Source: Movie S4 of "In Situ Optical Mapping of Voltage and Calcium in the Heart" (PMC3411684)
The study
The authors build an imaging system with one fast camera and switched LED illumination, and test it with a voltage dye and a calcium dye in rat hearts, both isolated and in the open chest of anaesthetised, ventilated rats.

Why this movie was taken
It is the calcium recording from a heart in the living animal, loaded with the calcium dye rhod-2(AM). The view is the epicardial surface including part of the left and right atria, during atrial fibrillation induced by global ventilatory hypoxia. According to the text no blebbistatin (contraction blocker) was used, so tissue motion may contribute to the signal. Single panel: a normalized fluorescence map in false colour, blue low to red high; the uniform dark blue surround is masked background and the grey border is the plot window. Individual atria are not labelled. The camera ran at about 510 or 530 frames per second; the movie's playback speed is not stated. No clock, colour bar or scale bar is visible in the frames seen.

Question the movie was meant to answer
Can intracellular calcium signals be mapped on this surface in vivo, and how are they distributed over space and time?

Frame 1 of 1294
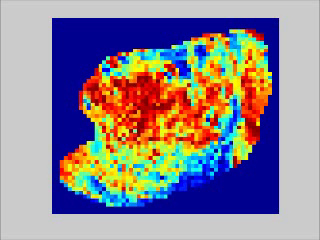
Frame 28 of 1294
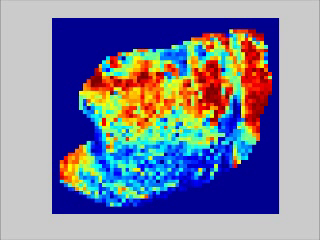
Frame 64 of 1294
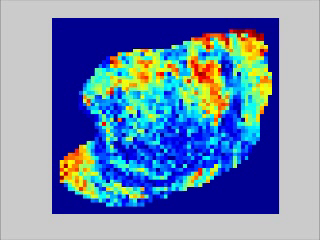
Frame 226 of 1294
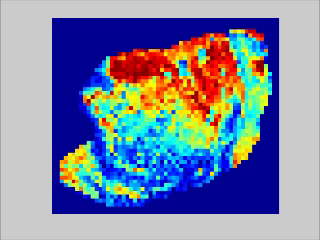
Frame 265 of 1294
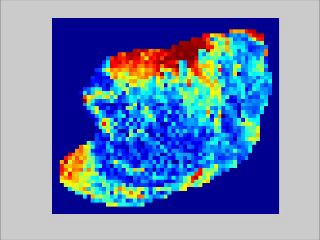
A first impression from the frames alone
Neighbouring muscle regions take turns responding strongly on successive beats of a regular drive. Seen: the far-edge muscle reaches a full high in waves 1, 3, 5 and 7 (frames 28-37, 407, 813, 1174-1183) and only an intermediate level in waves 2, 4 and 6 (frames 222-226, 592-637, 998-1021). The upper margin and its pocket do the opposite. The lower-margin patch that leads each wave returns every 190-195 movie frames without a matching alternation. Established: calcium alternans can be spatially discordant when conduction or calcium cycling differs between regions. Inference: discordant alternans or alternate-beat regional conduction failure, arising here in vivo under hypoxia without imposed pacing. Two-beat mechanical pull, for example from ventricles beating at half the rate, remains a serious alternative because contraction was not blocked.

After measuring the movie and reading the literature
Rat atrium regions alternate on successive fast beats
In one recording of one living, oxygen-starved rat heart, a regular wave crosses the atrium with the same timing on every beat, but some rim regions light up strongly only on odd beats and their neighbours only on even beats; whether calcium or tissue movement alternates is untested.

The movie shows the base of one rat heart, mostly a rounded dark body (probably an atrial appendage) against the brighter ventricle. No other movie of the paper can test the finding (0 of 4), and motion correction, voltage and ECG are not available. So the pattern is seen; its cause is untested.

The authors call the rhythm disorganised atrial fibrillation. In the pixels it is orderly: one wave runs from the lower to the upper margin, and the leading patch peaks every 192-204 movie frames, about 8 Hz by inference.

The alternation is real. The far edge peaks at 0.85-0.90 on 4 of 4 odd waves and 0.48-0.52 on 3 of 3 even waves. The upper margin does the reverse on all 7. In 1125 of 1532 pixels the sign is the same in every successive pair of beats; in 407 it is not. One detail is wrong: the pocket I measured follows the far edge weakly, and the leading patch alternates mildly.

Arrival times do not alternate: odd and even half-rise times differ by a median of 1.5 movie frames. The half-rate part travels with the wave, with slope 0.8-1.0, whereas a simulated fixed-time tug gives 0. This rejects a simultaneous ventricular tug as the sole cause, though the evidence is modest deep inside, and a spreading ventricular contraction was not modelled. The test cannot separate calcium from atrial contraction, since both follow the wave.

Movement remains likely to contribute. Contraction was not blocked, alternation is strongest at rims (ratio 0.56 near the edge, 0.16 deep inside), and opposite bands flip within one pixel. Against that, I measured little displacement between odd and even beats, though the test is weak on scaled maps.

I favour an alternating atrial response whose opposite signs are partly made by movement (about 55%). Discordant calcium alternans with little motion gets 25%, ventricular drag 12%, local conduction failure 5%.

Figure 4D plots one alternation without remark. The nearest paper I opened found discordant calcium alternans in paced isolated rat atria at about half this cycle length. Another found half-rate contraction above about 8 Hz in beating rabbit hearts. What would be new, if calcium is the cause, is the unpaced, living, hypoxic atrium. That is one case in one animal.

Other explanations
1. Spatially discordant atrial calcium alternans with little motion (0.25). For: wave-locking, unchanged activation times, interior alternation (546 of 791 deep pixels consistent), little measured displacement; known in paced isolated rat atria. Against: strongest at rims, one-pixel flips, contraction not blocked, no voltage or ECG; published discordance needed 55-63 ms cycles, here 122-127 ms (inferred; hypoxia might shift this, untested).

2. Ventricle at half rate dragging the border, or ventricular tissue in the mask (0.12). For: upper margin lies on bright ventricle; half rate means about 245-255 ms, near the rats' reported beat interval of about 205-225 ms (Figure 3F, read by eye). Against: a simultaneous fixed-time tug gives slope 0 in simulation, measured 0.8-1.0. A ventricular contraction that itself spreads across the view was not simulated and stays open, mainly for the upper margin.

3. Alternate-beat conduction failure (0.05). For: left knob (0.07-0.08 vs 0.74-0.79) and upper margin (rise about 0.1 vs 0.5) nearly skip alternate beats. Against: they skip opposite beats, neighbours are on time on both, far edge still responds on weak beats.

4. Display, splice, saturation, aliasing (below 0.03). No splice, smooth well-sampled signals. Scaling inflates contrast but cannot create the A-B-A-B order.

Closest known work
Nearest: PMC8716408 (passages opened). Isolated, blebbistatin-treated, Rhod-2-loaded rat atria show spatially discordant calcium alternans with nodal lines at 62.5-55.6 ms pacing. Same: rat atrium, dye, opposite amplitude sequences. Left as new, if the calcium reading holds: unpaced, in the living animal, during a hypoxia-induced rhythm, at about twice the cycle length.

- PMC7264405 (passages opened): contracting rabbit hearts; above about 8 Hz contraction responded to every second beat without electrical alternans. Differs: ventricle, paced, ex vivo. It supports the mechanical reading equally.
- PMC5655020 (passages opened): discordant voltage and calcium alternans in isolated rabbit hearts, sharper calcium transitions. Differs: paced, motion blocked.
- PMC10952556 (passages opened): review of contracting hearts; no study had corrected motion for complex atrial structure.
- PMC6224482 (keyword search only): motion-tracking method.
- PMC9917890 (not opened; abstract): regional calcium differences in sheep left atrium.

Searches showed no discordant atrial calcium alternans in an intact animal; openly licensed titles and abstracts only.

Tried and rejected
- A simultaneous fixed-time movement as sole cause: rejected as modelled (simulated slope 0, measured 0.8-1.0). The test cannot tell calcium from contraction that follows the wave, nor exclude a spreading ventricular contraction.
- Alternating arrival times: none found.
- Rank analysis of the odd-even part (0.59, 0.24, then small): more than one pattern, not diagnostic.
- Block displacement: 0-0.5 pixel, mostly 0-0.25. Goes against large bulk motion, but the control shifted the normalised map, not raw images.
- Late event: after frame 1150 the lower-left lobe falls to 0.12 from an earlier minimum of 0.56. Breath, drift or filter end-effect not resolved; excluded from the harmonic fits.
- A check returned nothing; rerun as a check.

